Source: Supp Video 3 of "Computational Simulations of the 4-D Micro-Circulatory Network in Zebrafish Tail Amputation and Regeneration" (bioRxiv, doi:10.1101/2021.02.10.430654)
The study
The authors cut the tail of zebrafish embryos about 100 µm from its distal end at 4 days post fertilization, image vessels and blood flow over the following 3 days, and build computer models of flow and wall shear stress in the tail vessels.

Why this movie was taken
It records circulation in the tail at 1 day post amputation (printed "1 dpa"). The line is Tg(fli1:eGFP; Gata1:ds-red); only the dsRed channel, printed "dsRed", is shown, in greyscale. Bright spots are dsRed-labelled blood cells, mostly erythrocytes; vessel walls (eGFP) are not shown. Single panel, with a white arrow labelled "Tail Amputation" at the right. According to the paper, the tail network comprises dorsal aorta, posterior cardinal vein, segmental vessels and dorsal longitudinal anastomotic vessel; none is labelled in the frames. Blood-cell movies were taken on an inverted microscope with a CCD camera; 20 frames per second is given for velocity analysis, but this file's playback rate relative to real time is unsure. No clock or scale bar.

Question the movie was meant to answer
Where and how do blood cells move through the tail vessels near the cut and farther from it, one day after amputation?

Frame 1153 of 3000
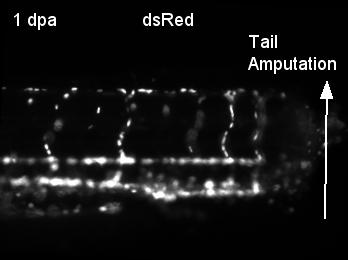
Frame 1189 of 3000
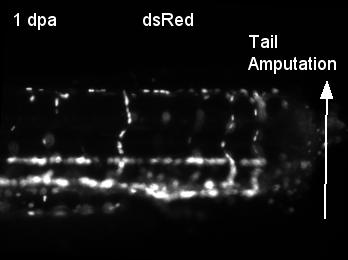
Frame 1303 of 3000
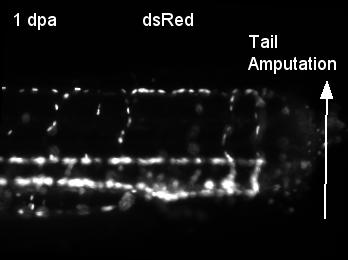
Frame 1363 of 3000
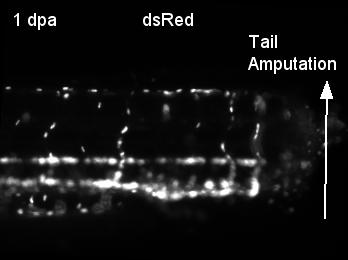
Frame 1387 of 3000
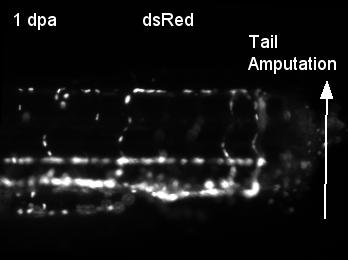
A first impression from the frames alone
A sparse distal loop already carries cells one day after the cut. Seen, from the notes: five erythrocytes leave the dorsal vessel's tip, descend, pass a small plexus and reach or close on the vein. None is seen in roughly the first 1100 frames, and none enters late. Cells stop and restart together. Inference: one narrow path with high resistance, either a newly lumenized loop or a surviving vessel. The long cell-free start shows that a brief recording could wrongly score this region as unperfused. Cells are also a poor test of perfusion here, because plasma could pass without them.

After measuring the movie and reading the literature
Single blood cells stall in a wound-edge vessel
In one fish, a day after its tail tip was cut off, a thin path beside the wound already carried six blood cells toward the main vein, and all six paused at the same spot, with cells behind them standing still until the spot cleared.

What could not be tested comes first: vessel walls, plasma, the tail before the cut and a second fish at one day are not available. The statements below concern one fish and six cells.

After a zebrafish tail is cut, blood must find a new way from dorsal vessels to the vein. The source paper says, citing this movie, that a connection begins to form by one day, but places the completed loop at three days and models day one without it. The movie shows cells already crossing. A variability map reveals a thin route from the dorsal vessel's hairpin tip, down beside the wound, through an S-shaped plexus, to the vein. Five bright cells and one faint cell enter after about frame 1110; a line 20 pixels away has none of the dorsal-limb traces. All five bright ones reach the plexus; three then merge and lose identity, and two are followed to the vein or its edge. The early period is not cell-free in the ventral part, and six entries cannot show clustering.

The stops have a pattern. Six of six cells dwell near (288,157), for about 45-170 frames. In four of four occupations with a cell behind, that cell stopped too: median upstream speed 0.005 against 0.296 px/frame, 0 of 461 time shifts as extreme. Motion at the dorsal tip was lower in six of six, while average motion in aorta, dorsal vessel and two segmental vessels did not change. A passive constriction plugged by single cells is the best inference (about 0.8).

Some measurements go against a simple, complete plug. Thirty-three of 82 occupied upstream samples were not near zero, and seven slow samples fell outside the windows. A downstream cell slowed in three of three occupations but never fully stopped; another did not recover its speed; cells also slowed within the plexus. Last-SV motion was low in one occupation. Leakage or a second feed is possible but untested.

Red-cell occlusion feedback is known in intact zebrafish vessels (PMC5747476), and the dorsal-to-vein loop is a known repair product, reported later (PMC8971683). What remains new is the one-day crossing with one shared stalling site.

Whether the vessel is new or survived the cut is open, about even. The 2-day and unamputated movies show no such loop. Roughly 110 cell peaks near the apex for six entries mean a short cell-based recording could miss such a path.

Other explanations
1) Falls in driving pressure: predicts no shared arrest site, and average DA, SV and DLAV motion is unchanged, though last-SV motion fell in one of six occupations; 0.08. 2) Cells adhere or linger at one site without plugging, upstream stops coincidental: 4 of 4 coupled stops speak against; 0.07. 3) Active gate, such as an endothelial valve or contracting cell: untested, not separated from passive narrowing; part of the remainder. 4) Migration through tissue: unlikely; repeated path at up to 0.66 px/frame. 5) Out-of-focus fold imitating a stall: unlikely, since upstream cells elsewhere also stop. 6) A pre-existing distal vessel left by a less severe cut: not excluded, about 0.45; the unamputated movie, another field, shows none near its DLAV tip, weak evidence. 7) Wrong day label: cannot be checked. 8) Compression artefact: rejected by the shifted line.

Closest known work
Nearest: PMC8971683 (opened, passages), same model with gata1:dsRed. Same: DLAV-PCV loop as repair product. Differs: cut at 3 dpf; initial DLAV-DA anastomosis at 2 dpa, loop scored at 4 dpa; no cell transit at 1 dpa or fixed stalling site in passages read (its supplements were not opened). Mechanism: PMC5747476 (opened, passages), red cells transiently block narrow vessels of intact 4 dpf zebrafish and feed back on flow. Left as new: in one fish, six cells crossing a wound-edge path at 1 dpa and all pausing at one site. Also PMC10721208 (opened by keyword), occlusion mentioned, no wound loop; PMC9098626 (opened by keyword), pressure in wound angiogenesis. PMC13334891, PMC12340613 seen as search openings only: capillary stalls in brain.

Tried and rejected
Clustered entry: not supported with six events. An early plug explaining the empty dorsal limb (bright cell at (293,172) leaves at about frame 800, before the first entry): untestable; tip motion in frames 1-1100 is 9.1, nearer the free value. General pressure pauses: not supported. First path lost cells at (290,170); redrawn. The automatic track of the faint cell jumped onto cell B and was discarded; its dwell was read by intensity. Claim that four cells were each followed to the vein: withdrawn, because A-C merge in the plexus. The tip region was moved slightly between checks (9.5 against 14.1) and 39 (6.9 against 10.0). Last-SV direction unresolved because kept frames alias fast cells. No speeds in micrometres per second: no scale bar, uncertain frame rate.

